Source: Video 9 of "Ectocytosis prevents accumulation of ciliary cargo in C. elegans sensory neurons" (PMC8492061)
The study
The authors put fluorescent tags on membrane proteins of ciliated sensory neurons in living C. elegans hermaphrodites, image the sensory endings and the glia around them, and test how ciliary traffic and glial activity affect these proteins.

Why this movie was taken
It looks at AFD, a temperature-sensing head neuron whose ending has many microvilli and a single cilium, all embedded in the amphid sheath glial cell (AMsh). The tetraspanin TSP-6 fused to wrmScarlet is expressed in AFD with the gcy-8 promoter and labels its membrane; AMsh is filled with cytoplasmic CFP. Left panel: merge, wrmScarlet magenta, CFP blue/cyan. Right panel: apparently the wrmScarlet channel alone, inverted (dark = bright signal). Labels mark the microvilli. The day 1 adult was immobilised with 10 mM tetramisole, which paralyses muscle but does not block ATP-dependent processes. Single confocal plane, 2.84 s between frames, about 8 min (printed clock 0 to 465 s). Frames may be held or repeated in the file. Scale bar 5 µm.

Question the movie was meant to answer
How do the AFD microvilli and their labelled membrane behave over minutes, in relation to the surrounding glial cell?

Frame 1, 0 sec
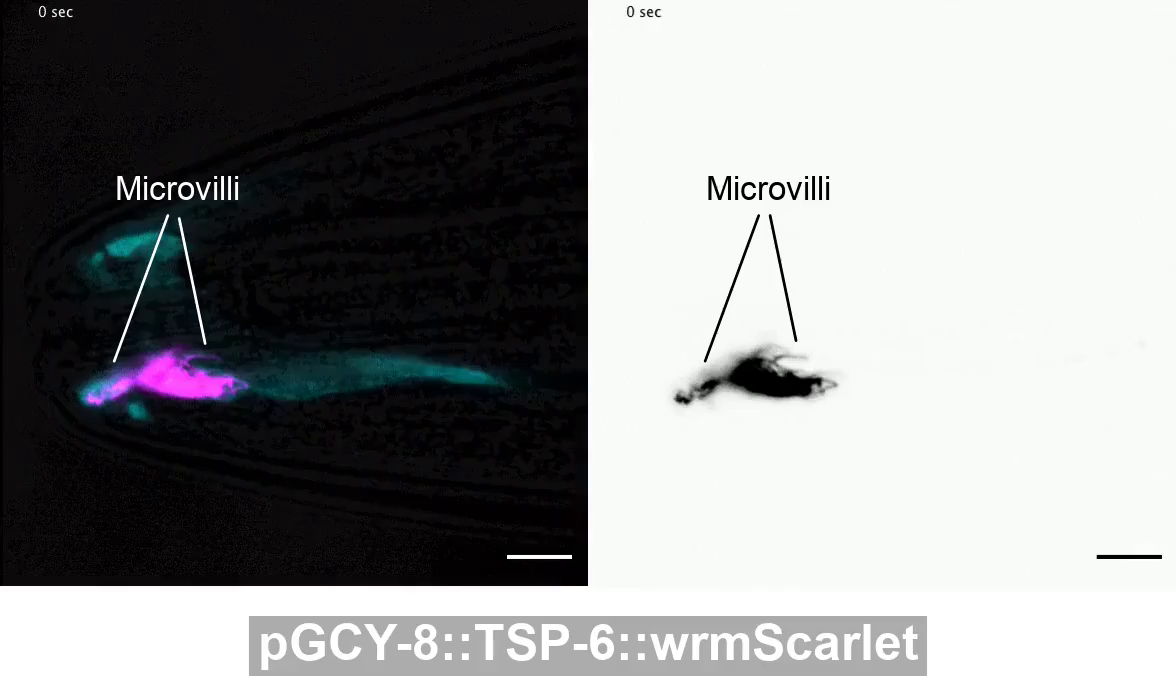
AFD is the worm's main thermosensory neuron. Its dendrite ends near the nose in a short cilium and dozens of actin-supported microvilli, which other work shows carry the receptor guanylyl cyclases, including GCY-8, that drive its cGMP-based temperature response. Unlike the amphid neurons whose cilia open to the outside, AFD stays buried in AMsh, so its membrane lies directly against glial membrane. AMsh is known to control microvillar shape partly through ions, and to engulf pieces of the AFD ending.

TSP-6, a four-pass membrane protein, shows where AFD membrane is, and CFP shows the glial cytoplasm. The movie can therefore test whether the microvilli are static or remodel, and whether AFD membrane leaves the neuron and enters glia. With muscle paralysed, local shape changes would probably reflect cellular activity.

At the start, AFD holds most of its visible TSP-6 in an ending about 12 µm long. Its dense core merges many microvilli, while finer ones project from the edge and rear, one apparently looped. The AMsh process continues well behind them toward the cell body, with almost no TSP-6 beyond a few very faint specks, too weak to call exported membrane. The opposite AMsh shows no AFD label, perhaps because its AFD lies outside this plane.

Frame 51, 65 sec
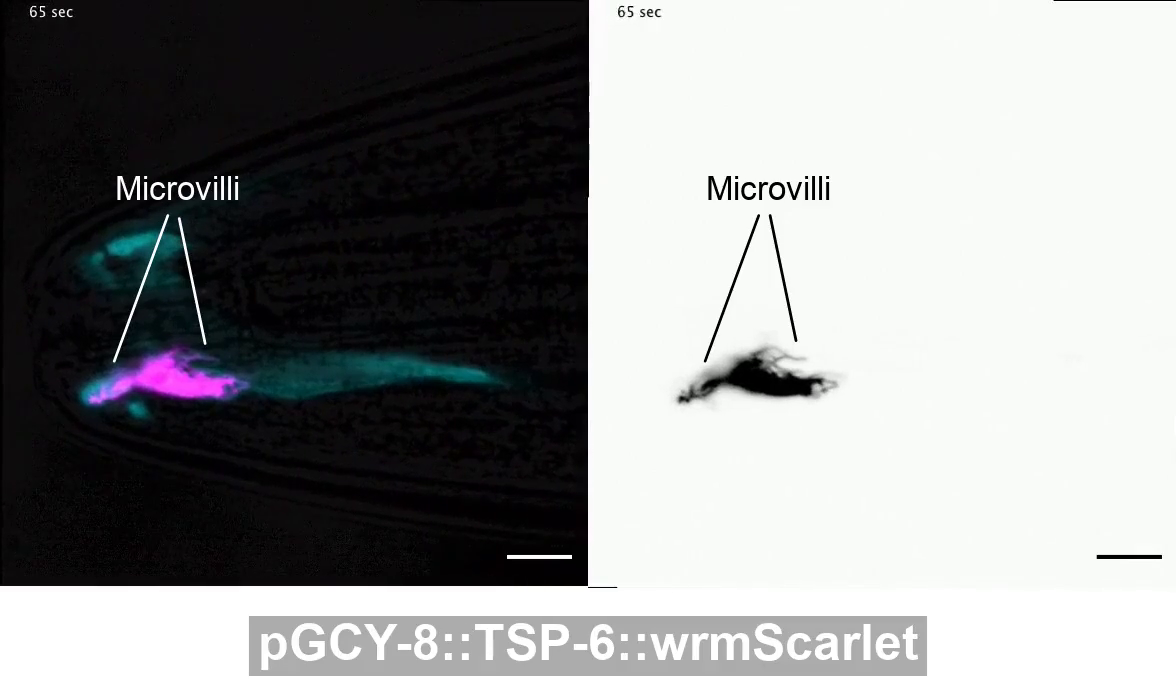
AFD's fine microvilli are changing shape while the body of its sensory ending holds still. Over about a minute, a slender projection on the upper side of the dense core bends and a neighbouring arch becomes distinct where the two meet, giving a wavier, more branched outline. Slender strands also rise behind the front tip, which draws back by roughly 0.3 µm. The loop at the rear keeps its outline and reach, so the change is local. Actin turnover and bending of flexible microvilli within the glial pocket are probable causes, but tips slipping in or out of the single confocal plane could look similar. The frames appear to have been computationally aligned, so the steady core says little about whole-head movement.

No TSP-6 piece visibly detaches from the ending. However, a faint speck already some 23 µm behind it waits for about 25 s, then moves off toward the cell body at roughly 0.15 µm/s and leaves the field by about 45 s. It lies beyond the visible end of the CFP-filled process, so it could be earlier AFD membrane inside glia or a vesicle in AFD's own dendrite.

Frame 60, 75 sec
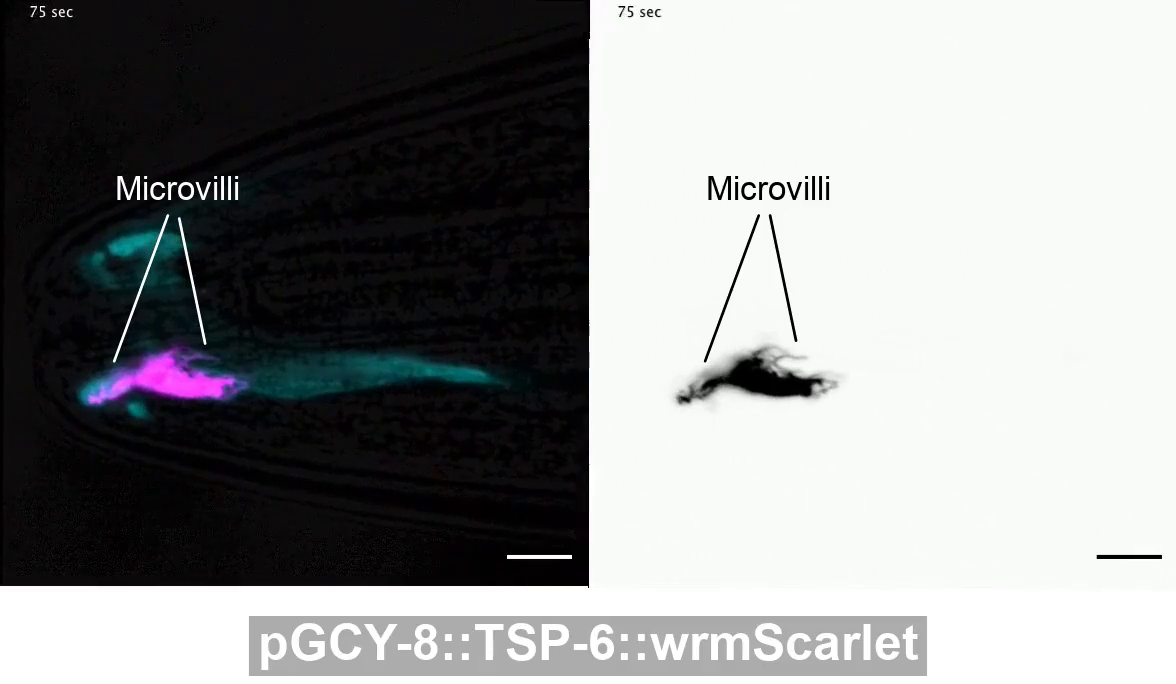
AFD's microvilli make at most small adjustments over these 10 s. The slender projections on the upper rear side keep their wavy, branched arrangement, with only slight differences in the curve and spacing of their outer ends, and the ragged rear tip is nearly unchanged. The dense core and front end hold still. The larger rearrangement seen over the previous minute therefore seems to build up over tens of seconds. That pace would fit gradual actin remodelling or slow bending, but the movie does not show actin, and slight focus drift could also account for changes this small.

AMsh keeps the same outline behind the ending, and no TSP-6-labelled piece is seen pinching off or moving into it. This interval is too short to say whether glial uptake of AFD membrane is rare or simply slow.

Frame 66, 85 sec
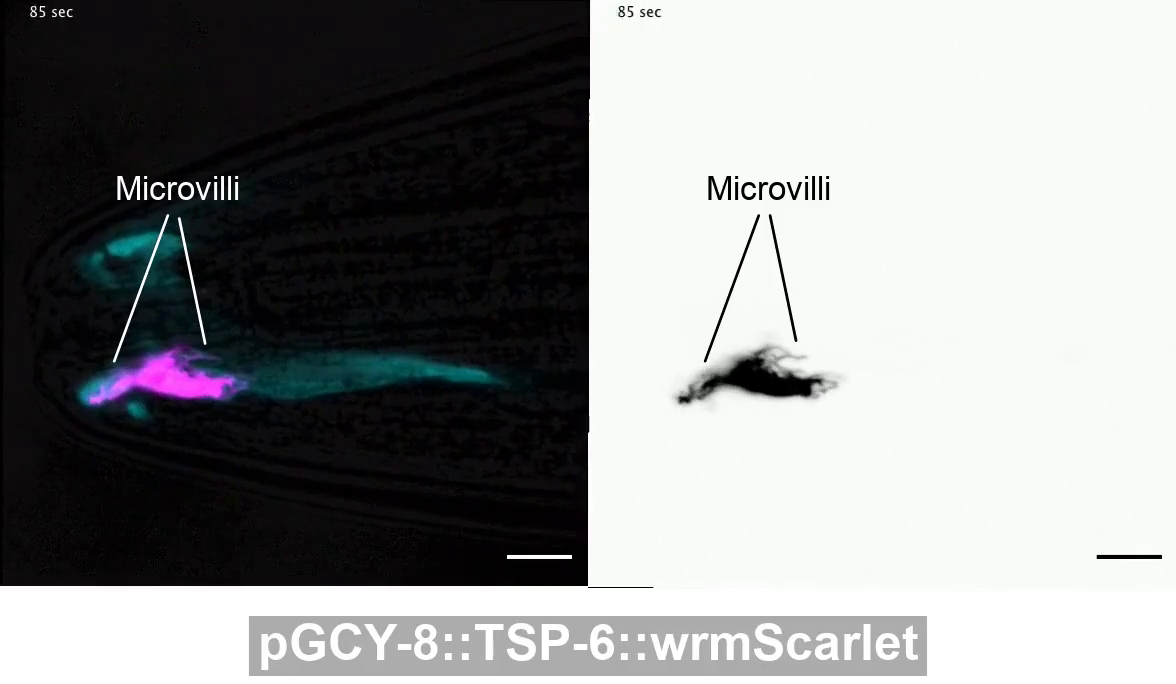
AFD's microvilli hold their arrangement over these 10 s, with no change that stands out from frame-to-frame variation. The slender projections above the dense core stay wavy and branched, and the rear loop keeps its outline and reach. With the previous interval, this makes about 20 s of near stability, so the larger change during the first minute was either slow or intermittent. Standing microvilli can still exchange actin and membrane proteins without changing shape, so a stable outline does not mean their contents are static.

AMsh also keeps its shape, and no TSP-6-labelled piece separates from AFD or appears in the glial process. The image edges tilt briefly at 80 s because of alignment, so a slight tilt through the focal plane could mimic small local bends, but none needs explaining here.

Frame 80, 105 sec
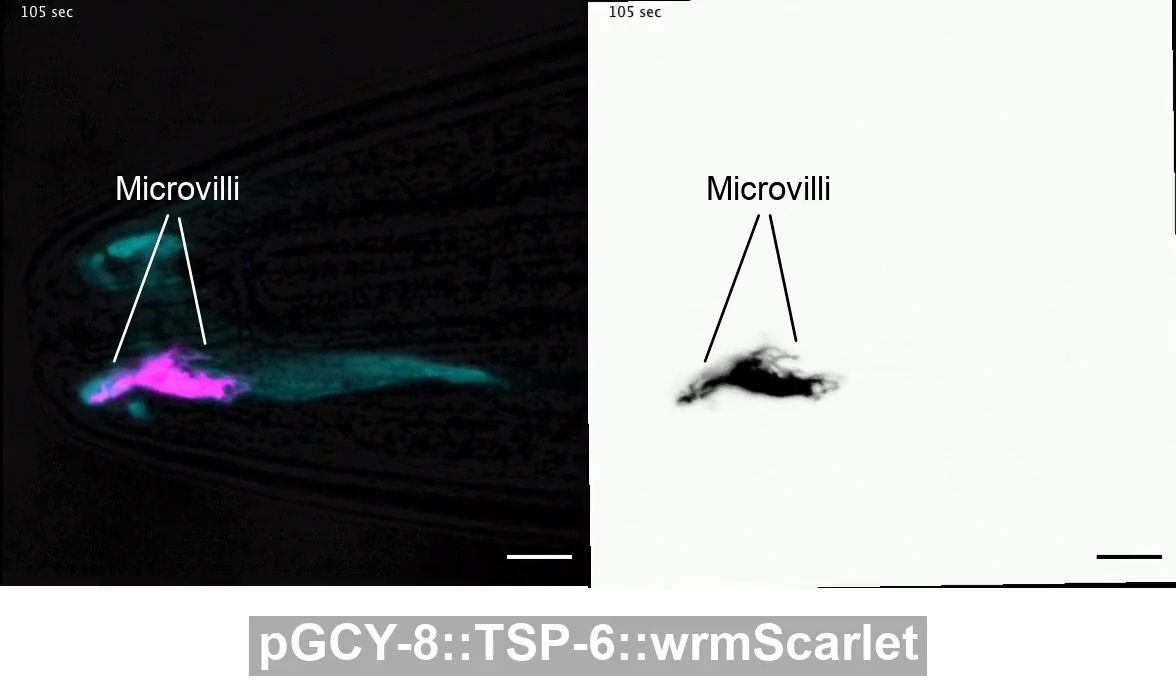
AFD shortens one of its slender upper microvilli while the rest of the sensory ending stays nearly unchanged. Between 100 and 105 s its tip draws back by about 0.5 µm and ends in a small swelling. The rear loop keeps its reach; only the pale gap between its base and the core grows clearer, giving a small, open mesh. Neighbouring groups of microvilli therefore need not change together. A uniform shift of the whole ending would have moved the rear tip and core too, although a tip dipping out of the focal plane could still look shorter.

Retraction by loss of actin from the core, or buckling of a flexible tip against the glial pocket, would fit a shorter strand with a thicker end; neither actin nor the pocket membrane is labelled. The apparent loops at the rear could be neighbouring microvilli that cross or touch, since single microvilli are too thin and closely packed to separate reliably here.

The strands remain joined to the ending, and AMsh behind them shows no TSP-6-labelled fragment, so this looks like reshaping without visible membrane release.

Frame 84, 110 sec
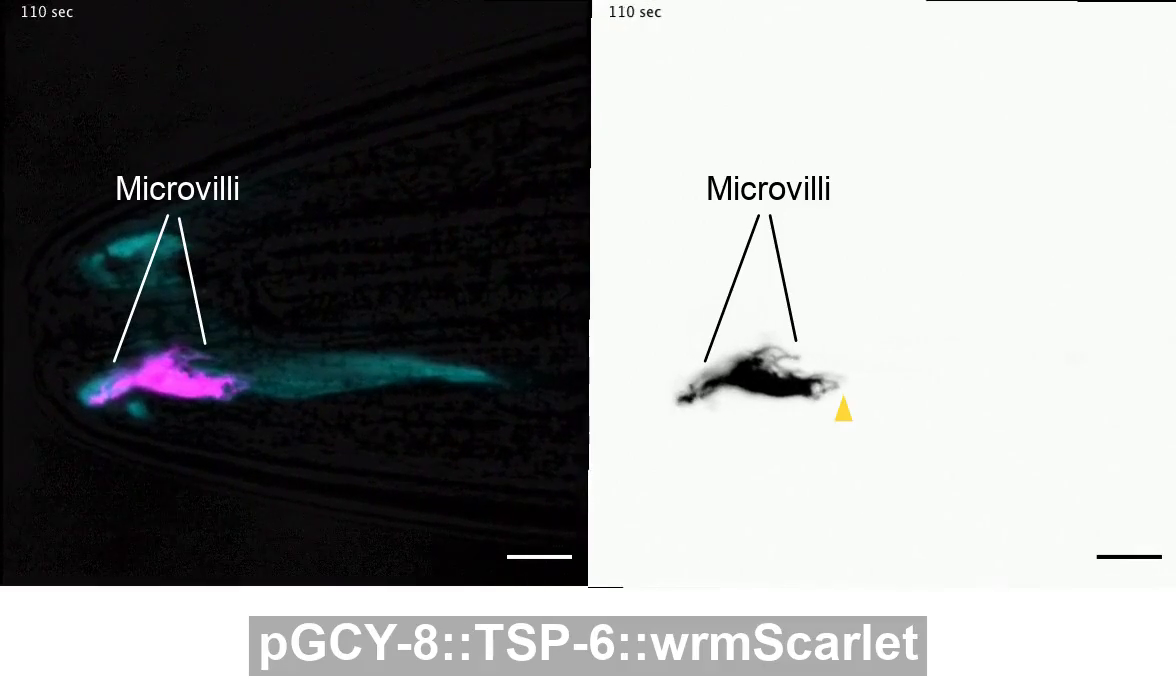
AFD's rearmost microvilli shift only slightly over these 5 s, with the outer strands of the small mesh drawing together into a more tapered tip. They remain joined to the dense core, while the front end and upper projections hold their arrangement. The authors' arrowhead first appears here, just behind this tip, so they probably regard it as the site of an event, but no TSP-6-labelled piece has separated yet.

Membrane gathered at the end of a thin protrusion could be a step toward budding, with AMsh pulling or engulfing the tip, or simply flexible microvilli bending against one another. A small focus change could give the same appearance, and the shift is close to frame-to-frame variation. A separate piece moving away into AMsh would favour release; a tip that spreads again would favour reshaping. For now, AMsh behind it keeps its outline and gains no clear AFD membrane.

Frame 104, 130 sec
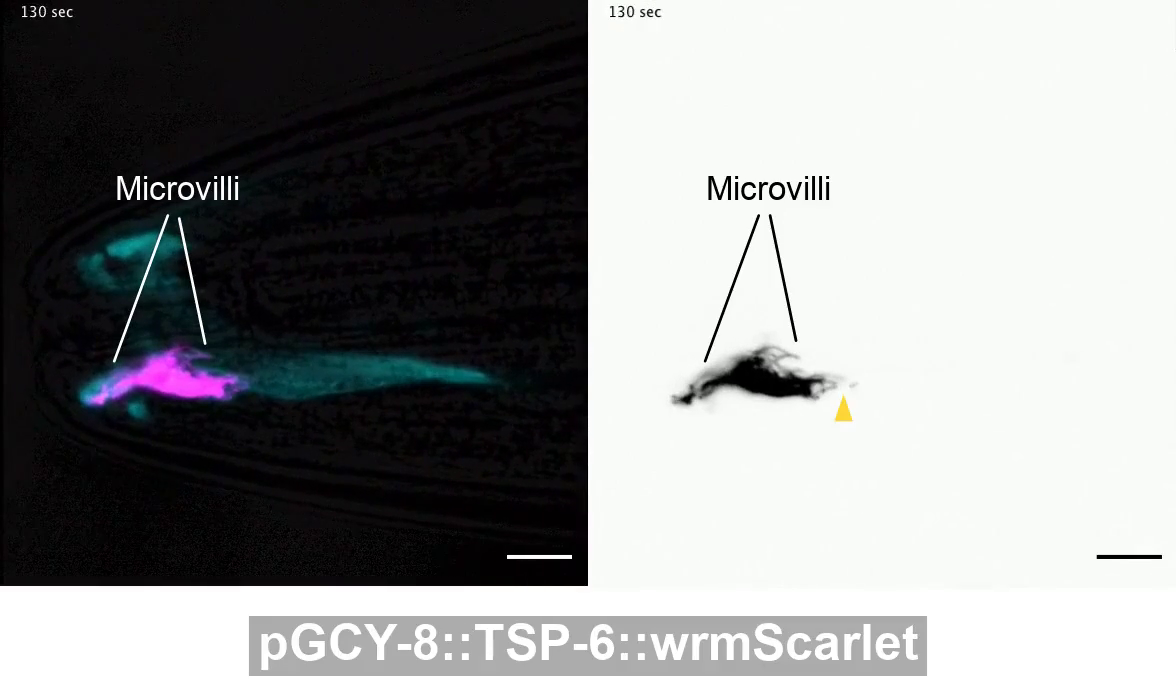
AFD may now be releasing a small piece of its sensory-ending membrane. A faint TSP-6 speck lies roughly 1 µm behind the rear loop, with a visible gap between them, where none was seen at 125 s. No speck approached from the cell-body side beforehand, so a local origin at the microvilli the authors marked is reasonable.

The break itself is not seen. The rear loop has the same reach at 125 and 130 s, so the piece was not visibly cut from its tip. A second, blurred strand just above it, lying mostly out of focus, is a possible source. Scission of a thin membrane neck on that strand, perhaps pulled by AMsh, would explain the piece; so would a vesicle, a bent microvillus or a microvillar end simply entering the focal plane.

The speck falls within the AMsh outline, but the movie cannot show whether it is inside glial cytoplasm or still in the pocket around AFD. Sustained movement away into AMsh would strengthen the case for release.

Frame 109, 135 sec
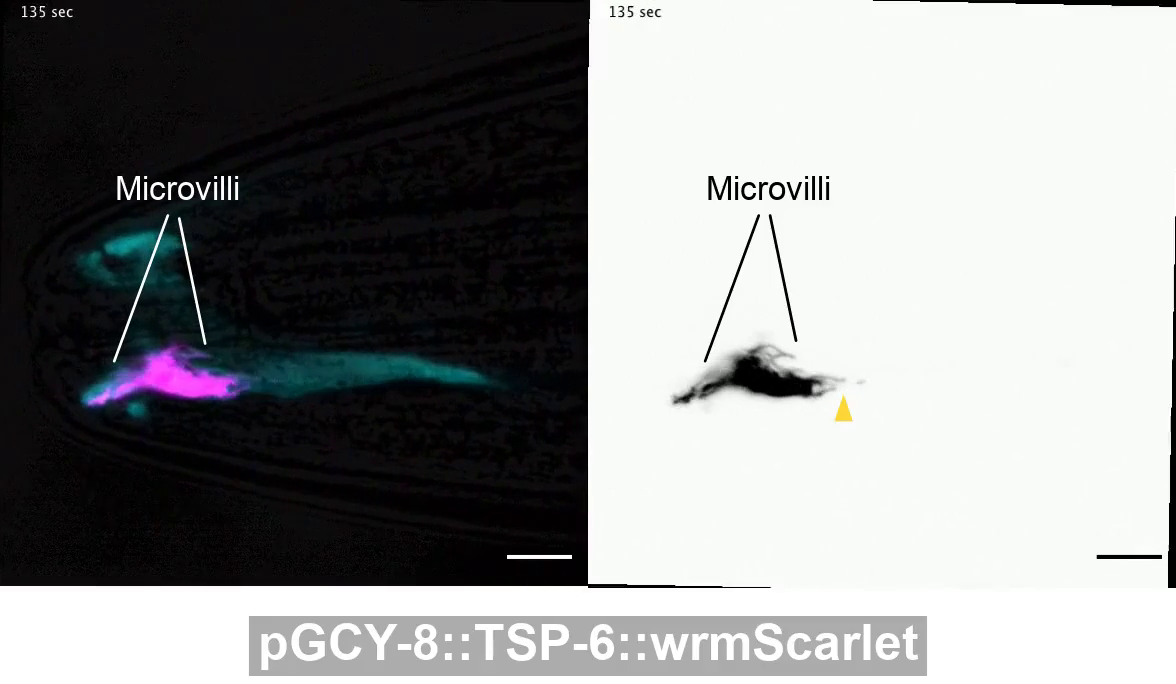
The separated piece of AFD membrane persists and moves slightly farther back within the AMsh outline, modestly strengthening the case for release. Its TSP-6 speck, now a short dash, lies about 0.5 µm farther from the dense core than at 130 s, with a gap still behind the rearmost microvilli. That displacement over about 5 s would fit glial pulling or uptake, but also passive drift in the pocket around AFD; one small step cannot tell these apart.

The microvilli left behind also change: one slender strand at the rear is now clearer and points toward the speck. It could be the stump of a protrusion that broke, or a longer microvillus whose middle is too thin, dim or out of focus to see. The front end of AFD changes slightly too, and this frame was visibly rotated during alignment, so a small tilt of the head may account for part of the shift.

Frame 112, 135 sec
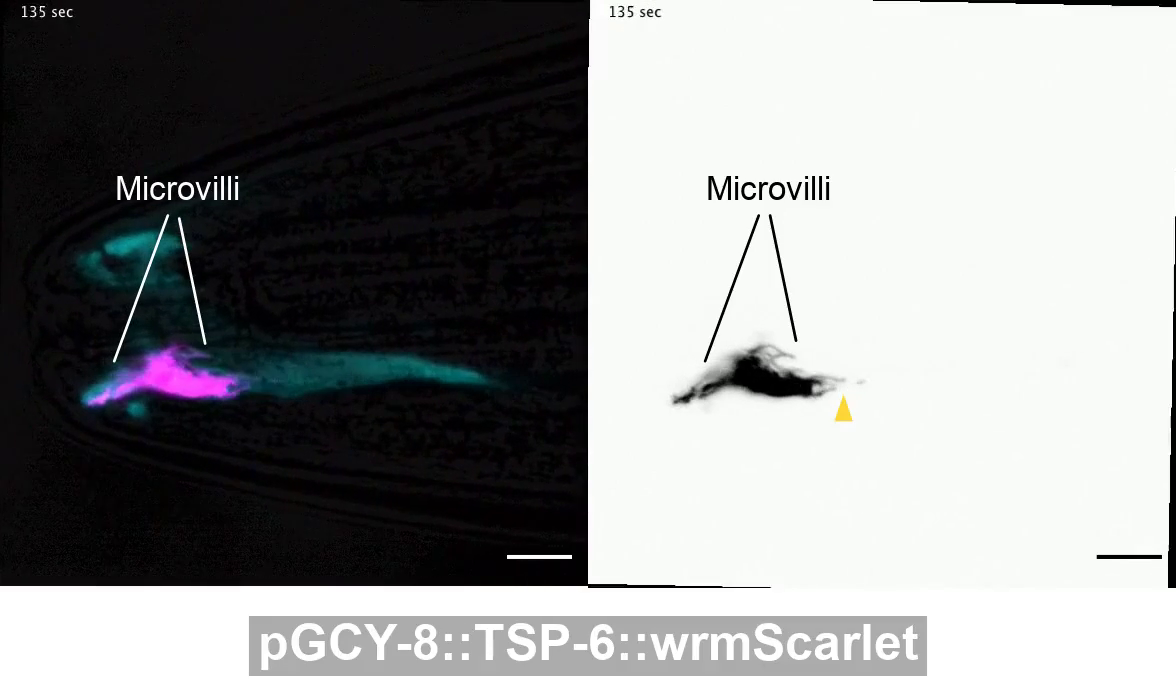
AFD and AMsh show no new behaviour here: the clock stays at 135 s and every structure is unchanged, so this is the same moment held on screen, probably to draw attention to the marked site. The TSP-6 dash therefore gains no further evidence of persistence or movement, and the case for release still rests on the gap that appeared by 130 s and the one small step backward.

The held view does help place the piece. Its position in the TSP-6 panel falls inside the AMsh outline, close behind AFD's rearmost microvilli, but it is too faint to stand out against CFP in the merge. It could thus lie in glial cytoplasm or still be outside the glial membrane in the pocket around AFD. Later frames showing it travel along the AMsh process would favour uptake; reconnection to the rear strand would favour an intact microvillus.

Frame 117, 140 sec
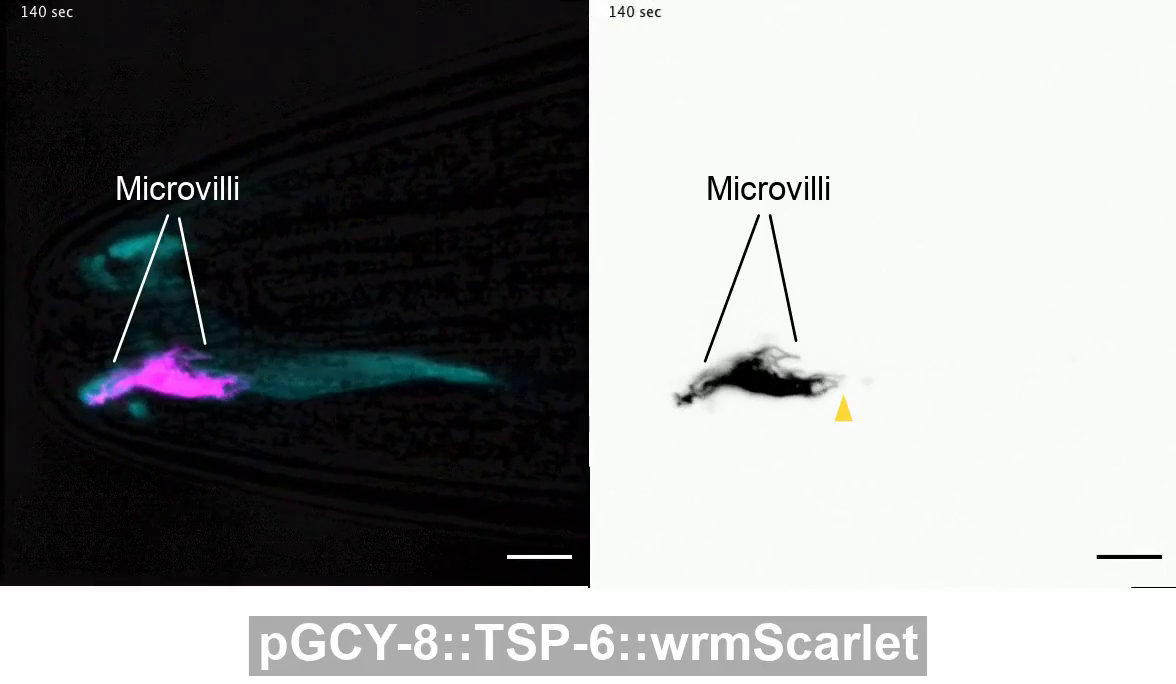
AFD's separated piece stays apart from the ending, and the gap behind it widens, which further strengthens the case for release. The TSP-6 speck sits about 0.5 µm farther back within the AMsh outline, while the rear strand that pointed toward it is paler and no longer than before. The gap therefore grows from roughly 0.9 to 1.2 µm, rather than closing as it would if the microvillus were visibly reconnecting.

The piece also changes from a short dash to a dimmer, rounder spot. A severed tube of membrane could round up into a vesicle this way, but a piece drifting out of the focal plane would also look rounder and paler. Over the 10 s since 130 s the piece has gained about 1.1 µm, whereas a barely visible stationary patch much farther back shifts with the realignment and then returns to its place. Realignment can therefore account for a single step but not for the net movement, which fits glial pulling or uptake, or drift in the pocket. Whether the piece lies inside AMsh cytoplasm remains unresolved.

